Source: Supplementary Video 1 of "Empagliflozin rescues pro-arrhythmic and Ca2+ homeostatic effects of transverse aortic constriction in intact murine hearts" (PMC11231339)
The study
The authors narrow the aorta of male C57BL6/J mice (transverse aortic constriction, TAC) to cause pressure overload and heart failure. They compare sham-operated, TAC-only and TAC plus empagliflozin hearts, isolated and Langendorff-perfused, using optical mapping of voltage and calcium.

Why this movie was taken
It belongs to the arrhythmia tests, in which hearts are paced at the ventricular apex, including bursts of 50 pulses at 20 ms intervals, before and after 1 µM isoproterenol. It shows a TAC-only heart, by the text after isoproterenol and burst pacing. Contraction is blocked with blebbistatin. The voltage dye RH237 was imaged at about 565 frames per second, and each pixel's signal was converted to an instantaneous phase. Single panel: colour gives phase, with a bar from -π/2 (green) through 0 (white) to π/2 (red); flat blue appears to be outside the mapped area. Stated scale about 242 µm per camera pixel. No clock is printed; playback timing and heart orientation are not stated.

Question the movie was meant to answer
How does the phase of electrical activity change over the heart surface with time, and what path does activation follow?

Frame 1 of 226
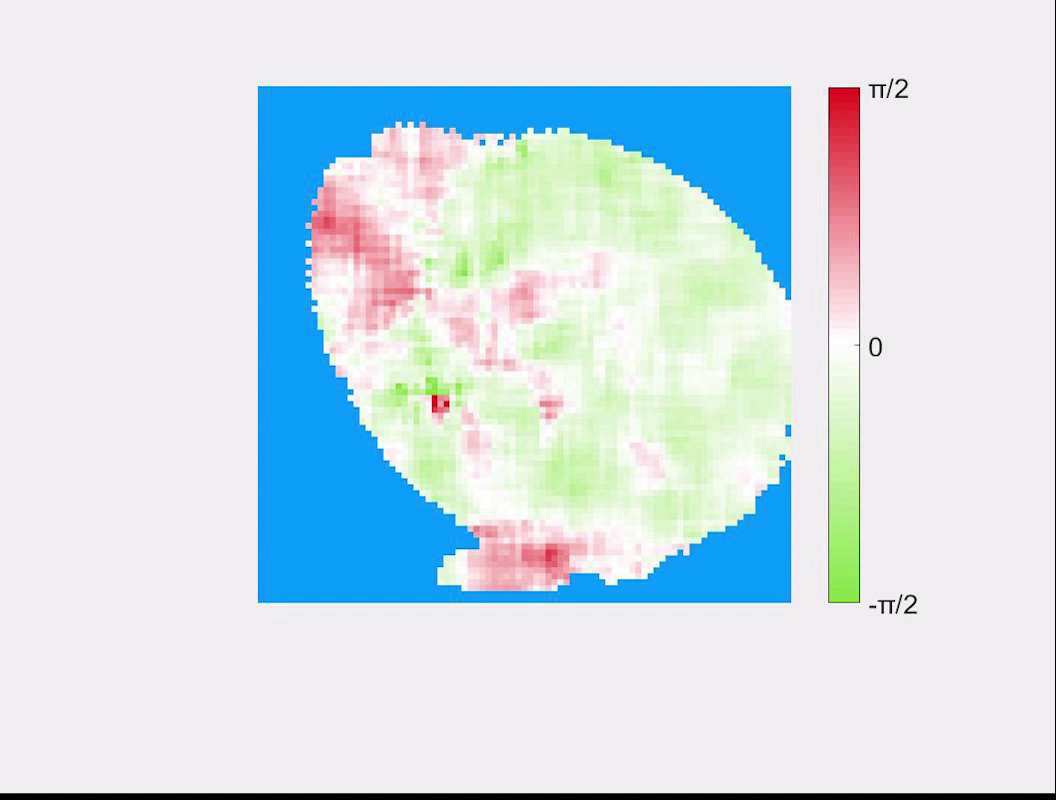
This is the surface of a mouse ventricle remodelled by pressure overload. Its myocytes are joined by gap junctions, so sodium-channel depolarisation in one cell brings its neighbours to threshold and an action potential normally sweeps the wall as one wave. Each cell then stays refractory until potassium currents repolarise it, which keeps the wave from turning back. In other failing hearts, hypertrophy, fibrosis and altered calcium handling slow conduction and make recovery uneven. Isoproterenol adds β-adrenergic calcium loading, and burst pacing tests whether this tissue will let a wave break and re-enter, or fire from a focus. With contraction blocked, RH237 reports membrane voltage, shown here as each site's place in its cycle.

At this moment, no organised wavefront is crossing the heart. Most of the surface sits near zero or slightly negative phase, while patches at two margins and a few inner islands are at more positive phase, so the tissue is nearly but not fully in step. That could be a pause between activations or a low-amplitude signal. One tiny spot pairs strongly positive with strongly negative phase; it may be a local conduction discontinuity or just noise, and a single frame cannot establish a rotor there.

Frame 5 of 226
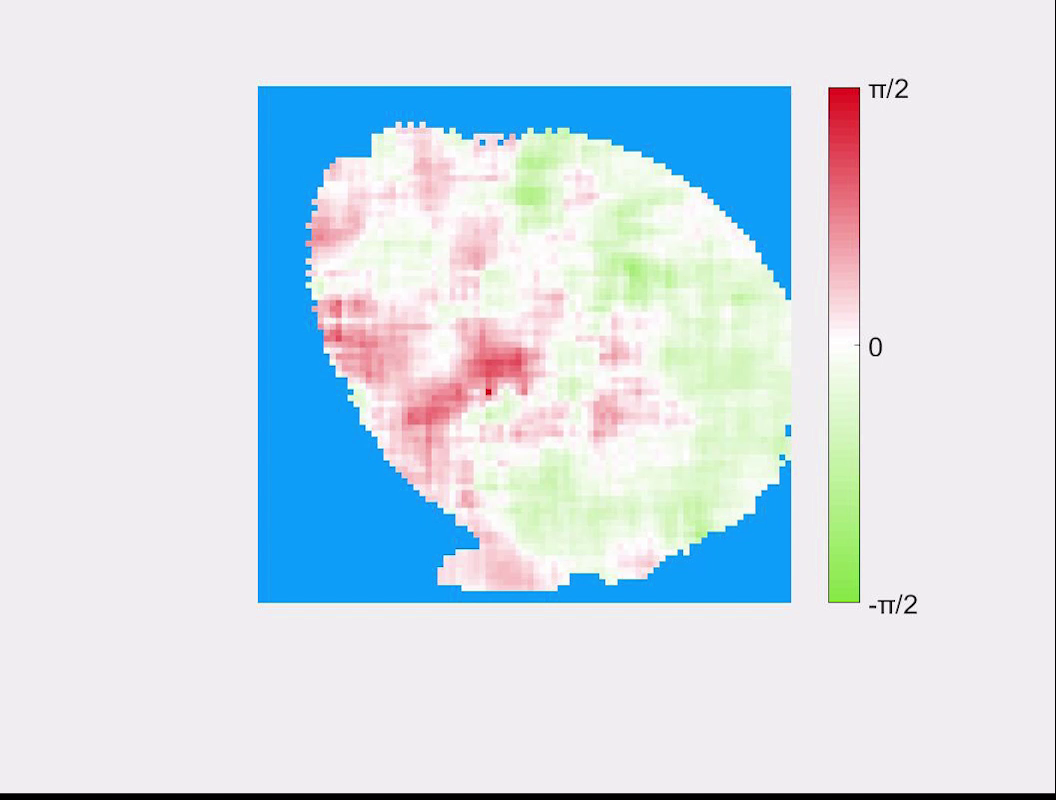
A patch of muscle out of step with the rest of the ventricle is shifting along one side of the heart, while the opposite wall stays close to zero or slightly negative phase. Positive phase weakens at the upper margin where it began, builds further down that flank, and by now forms a band reaching from the flank into the mid-surface. The small lower projection follows its own course, strengthening and then fading.

This stepwise handover suggests activity, or recovery from it, passing between neighbouring coupled cells, but the patch is broken and does not sweep the whole wall. Uneven conduction or recovery in the remodelled muscle could do this; so could weak, noisy signals between beats. The map does not say whether positive phase means upstroke or repolarisation.

The tiny paired spot noted earlier did not persist as a pivot: positive phase spread around it, and similar specks came and went elsewhere. No rotor or complete circuit is visible.

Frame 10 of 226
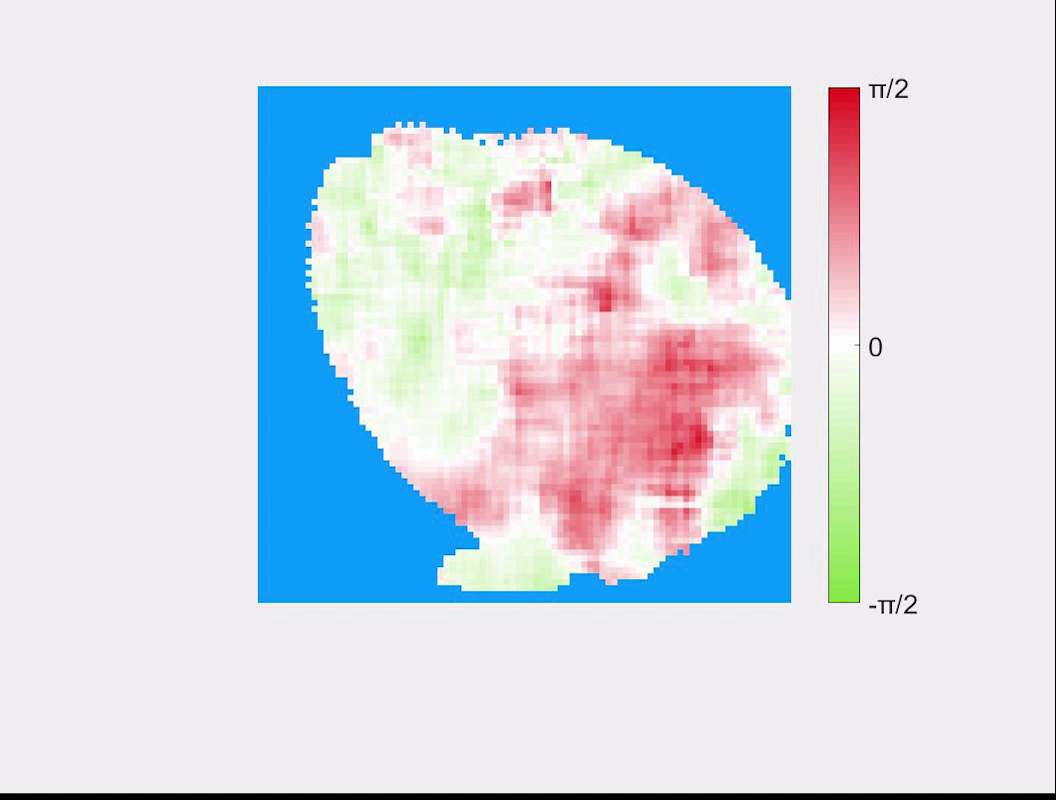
A broad wave of activity is now passing from the first flank into the opposite wall. Positive phase moves down that flank, merges across the muscle near the small projection, then spreads into the far wall, which had been mildly negative. The flank behind it returns to zero or slightly negative phase, as expected if its myocytes have moved to a later part of their cycle while their gap-junction-coupled neighbours take over.

The advance is uneven: a strip at the far margin stays negative, and separate patches turn positive higher on that wall, perhaps through slowed or patchy conduction, or arrival from deeper or hidden muscle. Tiny specks of opposite extreme phase flash where the wave enters, then vanish, so they are not stable pivots.

The path bends from the flank through the mid-surface and lower muscle, which suits re-entry, but a focus on the flank or out of view could also send out such a wave. No circuit has closed yet.

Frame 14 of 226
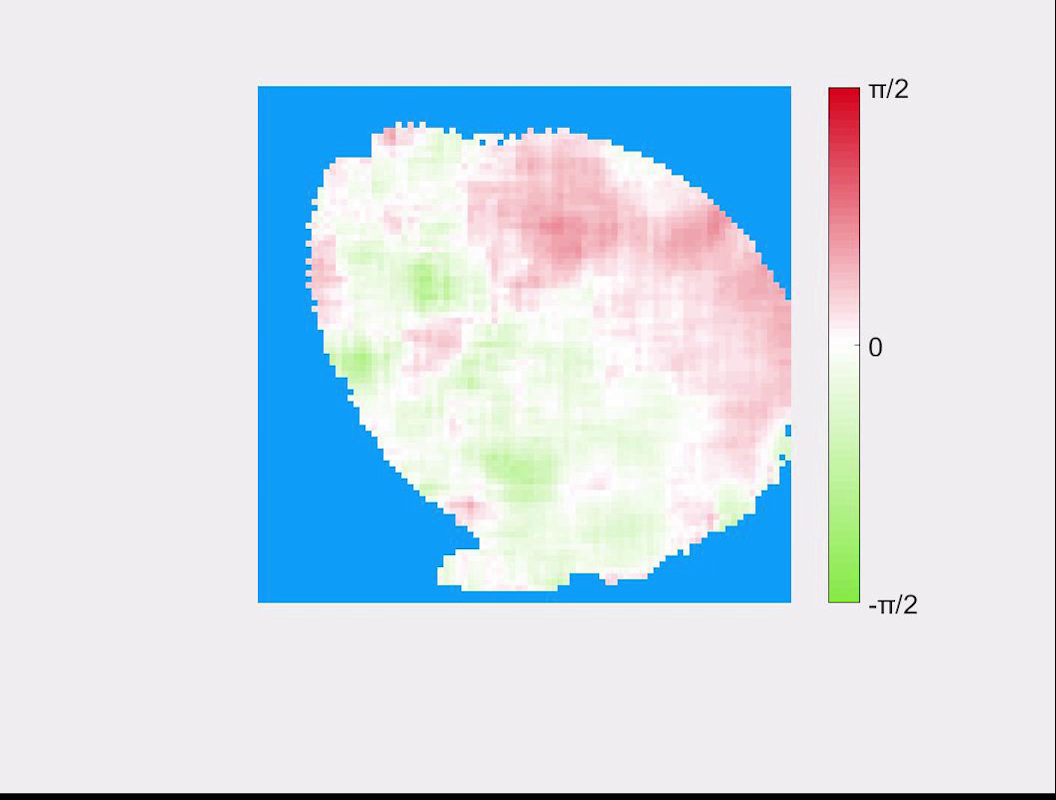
The wave finishes crossing the far wall and then dies down, leaving the muscle it crossed first further along its cycle. Positive phase reaches the far margin, including most of the strip that had lagged, while the mid-surface and the region near the small projection return to zero or slightly negative phase. That order fits myocytes behind the wave moving on while their neighbours are still active.

The upper muscle did not simply wait for this front: a small patch there strengthened on its own, then merged with the wave around a notch of near-zero tissue. It may be a second arrival from deeper muscle, or conduction along a faster hidden path. The upper region now keeps the strongest positive phase, though it too is weakening.

Activity has therefore gone from the first flank, past the projection, up the far wall to the upper muscle, most of a loop. The first flank shows only faint, scattered positive phase, so re-entry there is not established, and a focus sending out separate waves remains possible.

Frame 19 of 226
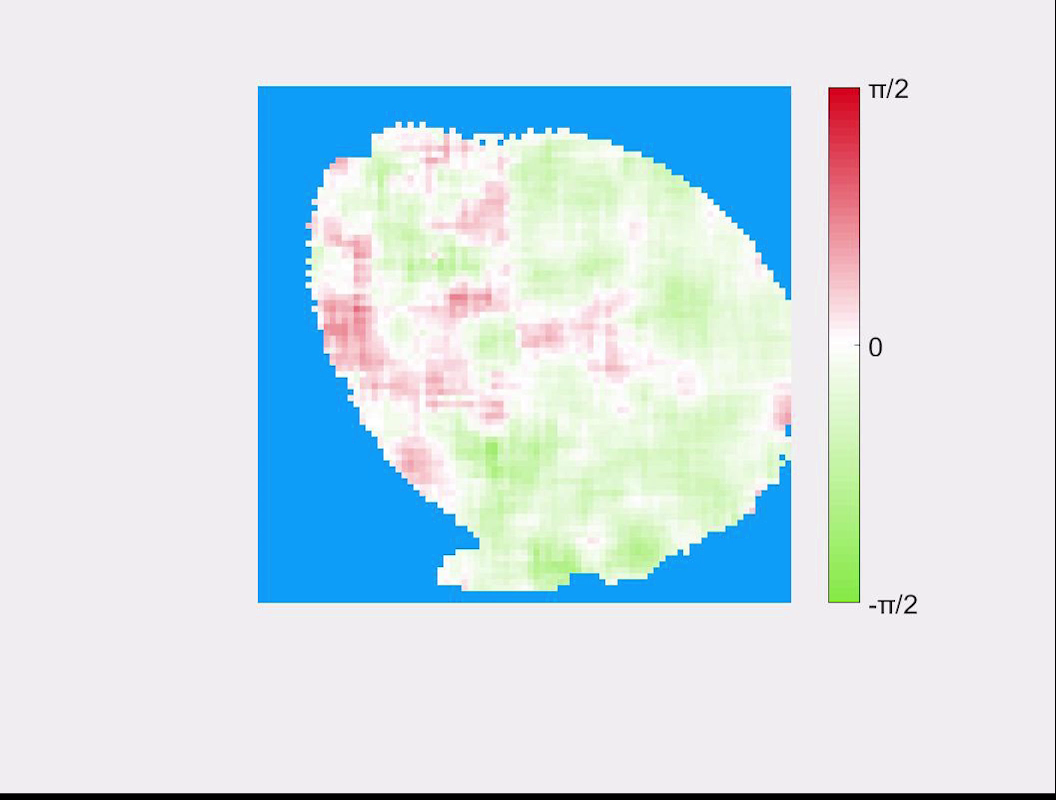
The far wall and upper muscle leave positive phase together rather than as a trailing edge, and a second episode of activity then builds on the first flank. A speck of paired extreme phase appears on that flank's inner side as the upper muscle fades. A strong positive patch replaces it, then breaks up as positive phase spreads down the flank and reaches the mid-surface in disconnected islands. A separate patch near the projection peaks and begins to weaken. The far wall stays mildly negative, perhaps still recovering or not yet reached.

The return to the same flank and mid-surface suggests a repeating rhythm. Re-entry could produce it, but no continuous front links the fading upper muscle to the flank, so a repeating focus or a wave emerging from deeper muscle fits equally well. The islands may reflect patchy conduction through fibrotic or unevenly recovered muscle, though weak signals could fragment the map similarly. The speck gave way to a patch within about a frame, so it marks a local phase jump, not a lasting pivot.

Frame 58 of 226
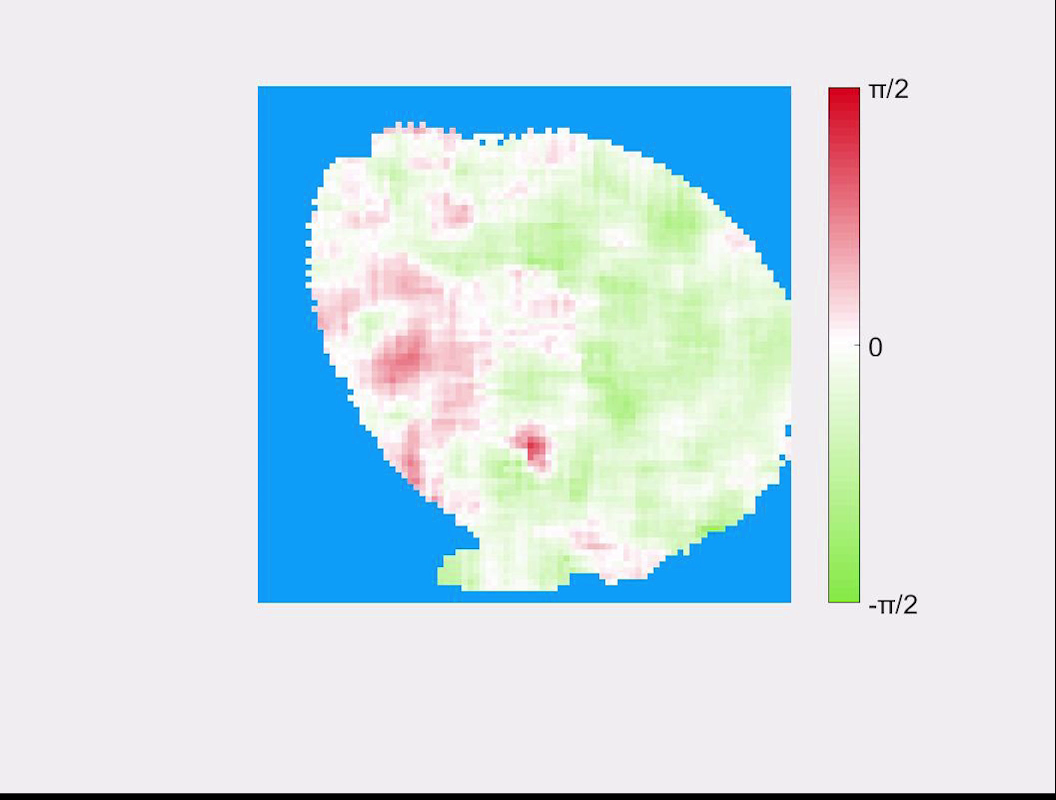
The ventricle has kept the same self-repeating rhythm over roughly two more cycles, and along the same main route. Activity builds in fragments on the first flank, takes in the mid-surface around a small near-zero island, passes down toward the projection, sweeps the far wall quickly and reaches the upper muscle. As that muscle fades, weak islands appear between it and the flank, and the flank then rises again.

Those islands lie in different places in the two cycles and cover only about 2% of the surface at the quietest moment, so they do not show a wave travelling back. A fixed re-entrant circuit would repeat its route in this way, but so would a fixed focus or a deeper pathway that surfaces at the flank. If there is a return limb it is slow and broken, perhaps because conduction through fibrotic or incompletely recovered myocytes is delayed; in re-entry, such delay gives tissue ahead time to regain excitability.

The projection fires with the wave in one cycle and about five frames after the neighbouring lower muscle in the next, so it may be weakly coupled or separate tissue. No lasting pivot is visible; the new isolated spot could be local breakthrough or noise.

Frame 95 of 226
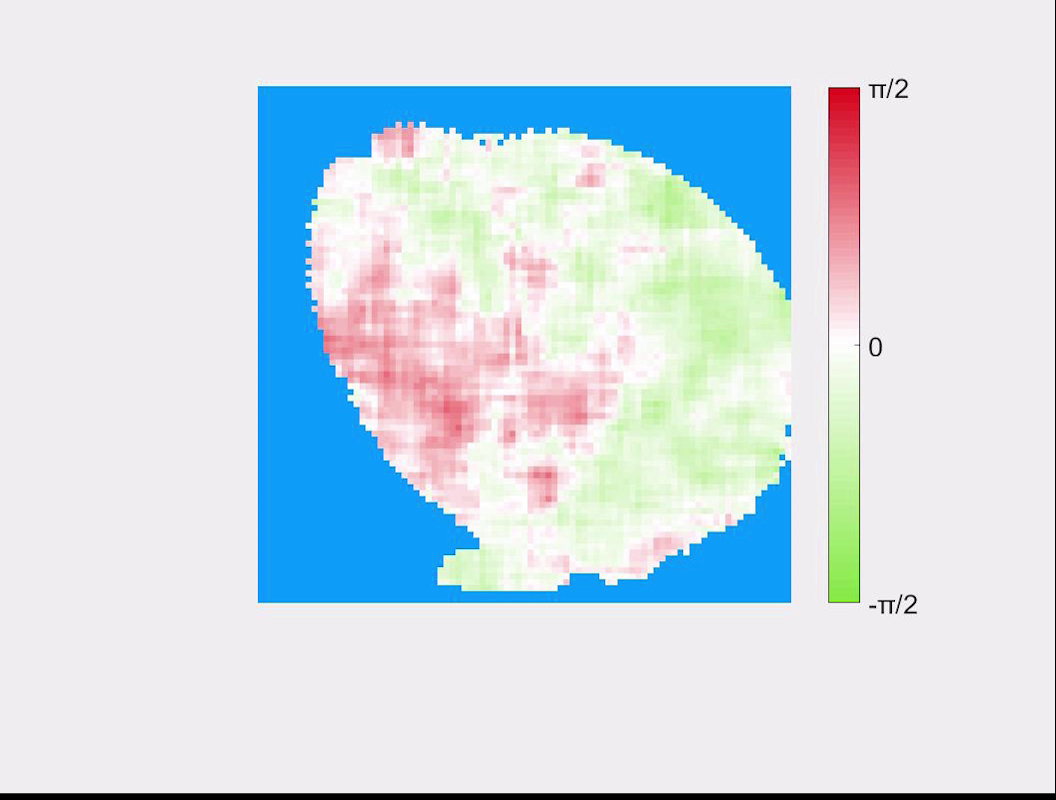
The ventricle is still in the same regular rhythm two cycles later, so the arrhythmia sustains itself rather than breaking into disorganised waves. Each cycle takes about 18 frames; if these are consecutive camera frames, that is roughly 31 ms, far faster than a mouse sinus beat and slower than the 20 ms burst.

The order on the return side is easier to read this time: as the upper muscle fades, islands persist beside it, activity reappears high on the first flank, then descends in fragments to the lower flank and mid-surface band seen now. Between those steps only about 1% of the surface is positive, so this is a suggestive sequence and not a wavefront that can be followed; a focus or a deeper path would look much the same. The far wall activates within a few frames, after scattered upper patches, probably through fast or multiple-site entry.

The projection keeps its own time. It stayed almost quiet through one far-wall wave, then in the latest cycle fired about four frames before the lower muscle, having fired after its neighbours earlier, which suggests loose coupling or separate tissue. Paired specks remain transient, and no stable pivot appears on this half-cycle phase scale.

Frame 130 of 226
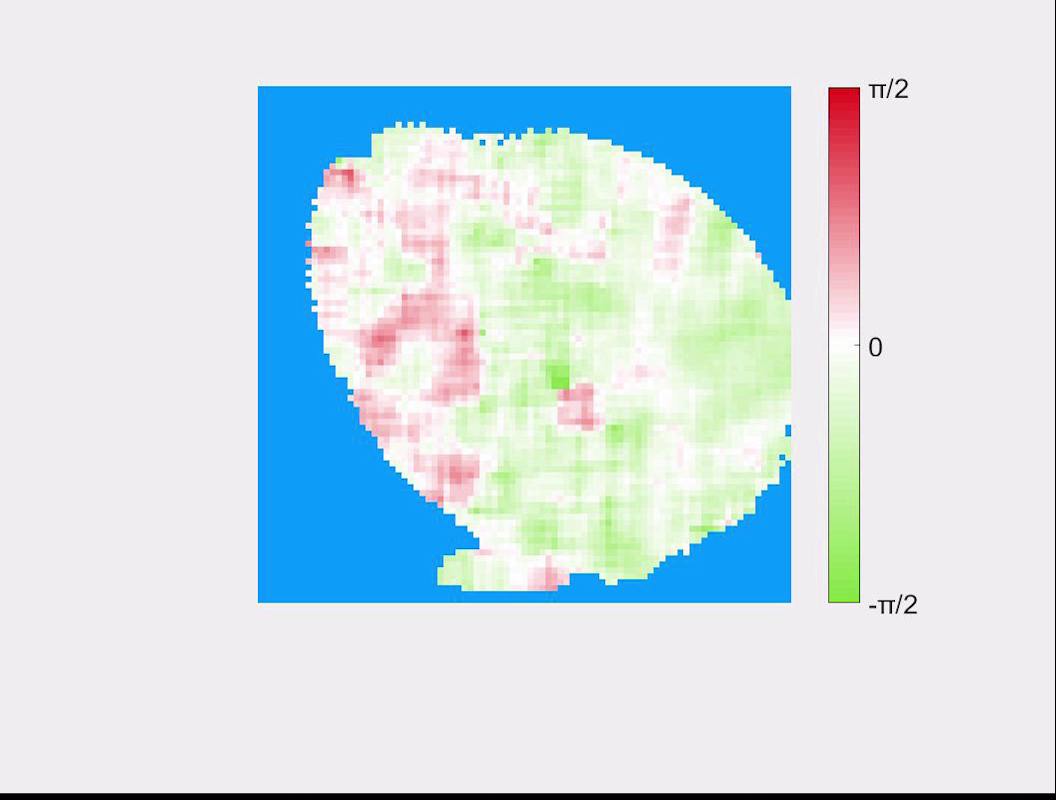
The ventricle holds the same rhythm of roughly 18 frames and again activates the far wall from its lower part upward, so the arrhythmia remains stable. The far wall's lower muscle turns positive first with scattered upper patches, nearly the whole wall follows within about two frames, and most of the lower part leaves first, as expected if its myocytes were activated first.

The return limb remains unseen: after the upper muscle fades, less than 1% of the surface is positive, and activity reappears at nearly the same time high on the first flank and farther down its inner side. Re-entry is still plausible, perhaps through deeper or hidden muscle, but a focus or breakthrough near the flank fits as well.

The projection fired strongly about six frames before the lower muscle in the previous cycle, together with weak activity along the far wall's lower margin, and it is nearly quiet now; it does not follow every ventricular wave.

The flank now activates in islands, briefly arching around a near-zero patch and less filled in than at a similar stage earlier. Uneven recovery or scarring could force such detours, as could weak signal. The arch does not complete a turn, and no lasting pivot is established.

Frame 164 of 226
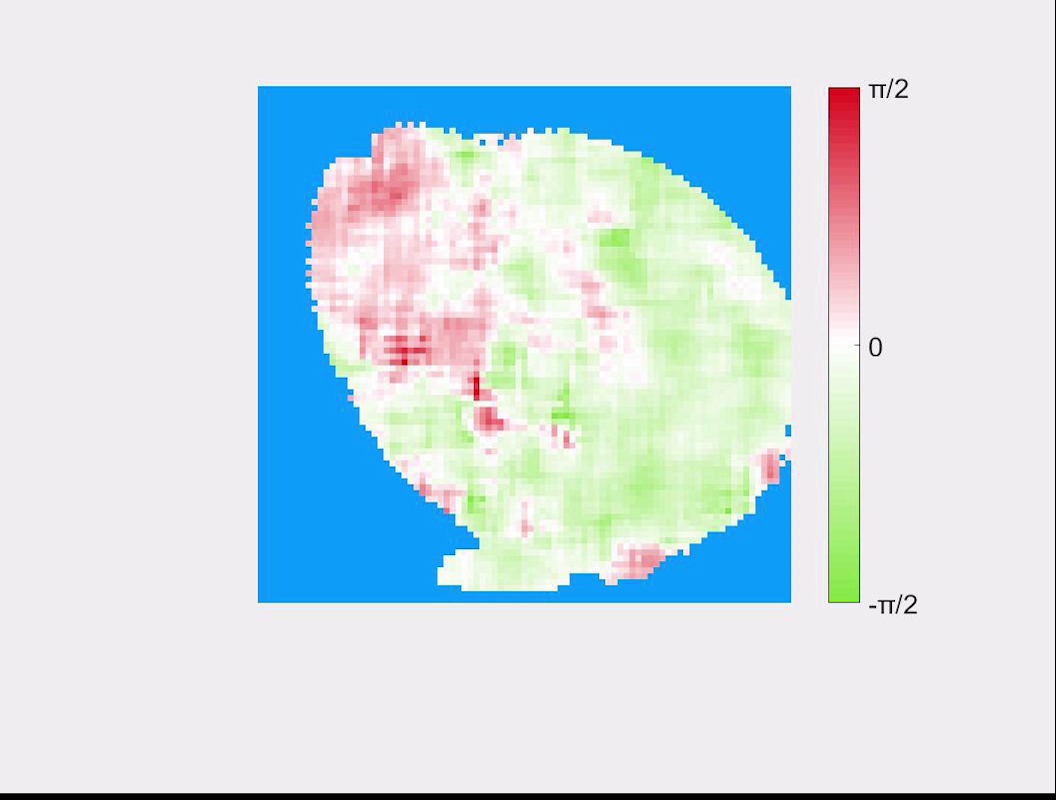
The ventricle keeps the same route and roughly 18-frame rhythm for about two more cycles, so the arrhythmia persists, though its early stage varies. Activity again passes from the first flank through the mid-surface and lower muscle, sweeps the far wall within about four frames and lingers last in the upper muscle.

Nearly the whole surface then falls to mild negative phase, as in the earlier cycles, leaving one small island high on the flank before the upper flank fills and activity descends to the band seen now. Surface re-entry would need some muscle always carrying the wave, so this lull means either very slow conduction through few myocytes or a return through deeper or hidden muscle; a flank focus also fits.

Patches at the far wall's lower margin turn positive before the main wave arrives. One cycle earlier they did so at the same moment as the projection, so that margin may share the projection's separate rhythm, though entry of the ventricular wave from the unseen side remains possible. The projection, strongly active then, is quiet now, supporting loose coupling. The sharp flank specks are not established pivots.

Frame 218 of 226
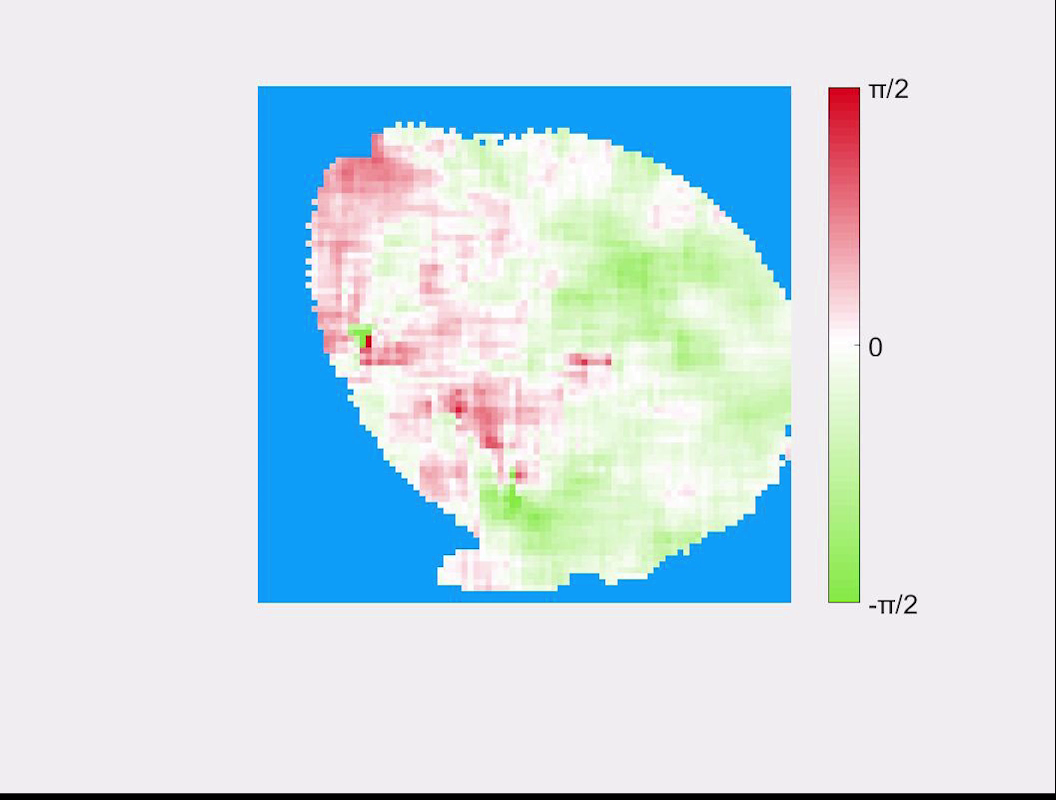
The ventricle has completed about three more cycles with the same roughly 18-frame rhythm and main route, so the arrhythmia is still stable near the end of the recording. The wave again crosses the lower muscle, sweeps up the far wall in a few frames and fades last in the upper muscle. The projection joins the first and third of these waves but not the second; it fires strongly on its own about seven frames before that one, together with patches at the far wall's lower margin. That margin therefore probably shares the projection's slower rhythm, at least in part, and does not simply show the ventricular wave arriving early from the unseen side.

The near-silent pause also returns. In the latest cycle, activity re-emerges mainly as a narrow, oblique strand along the flank's inner side to the mid-surface; the outer flank fills afterwards. Such a strand could be a surviving bundle between poorly conducting regions, the surface breakthrough of a deeper wave, or a chance pattern in weak signal, since it lasts only two or three frames. Re-entry with a hidden or very slow return limb remains plausible, but a flank focus is not excluded. The longest paired speck, on the flank, lasted about three frames, so no stable pivot is established.

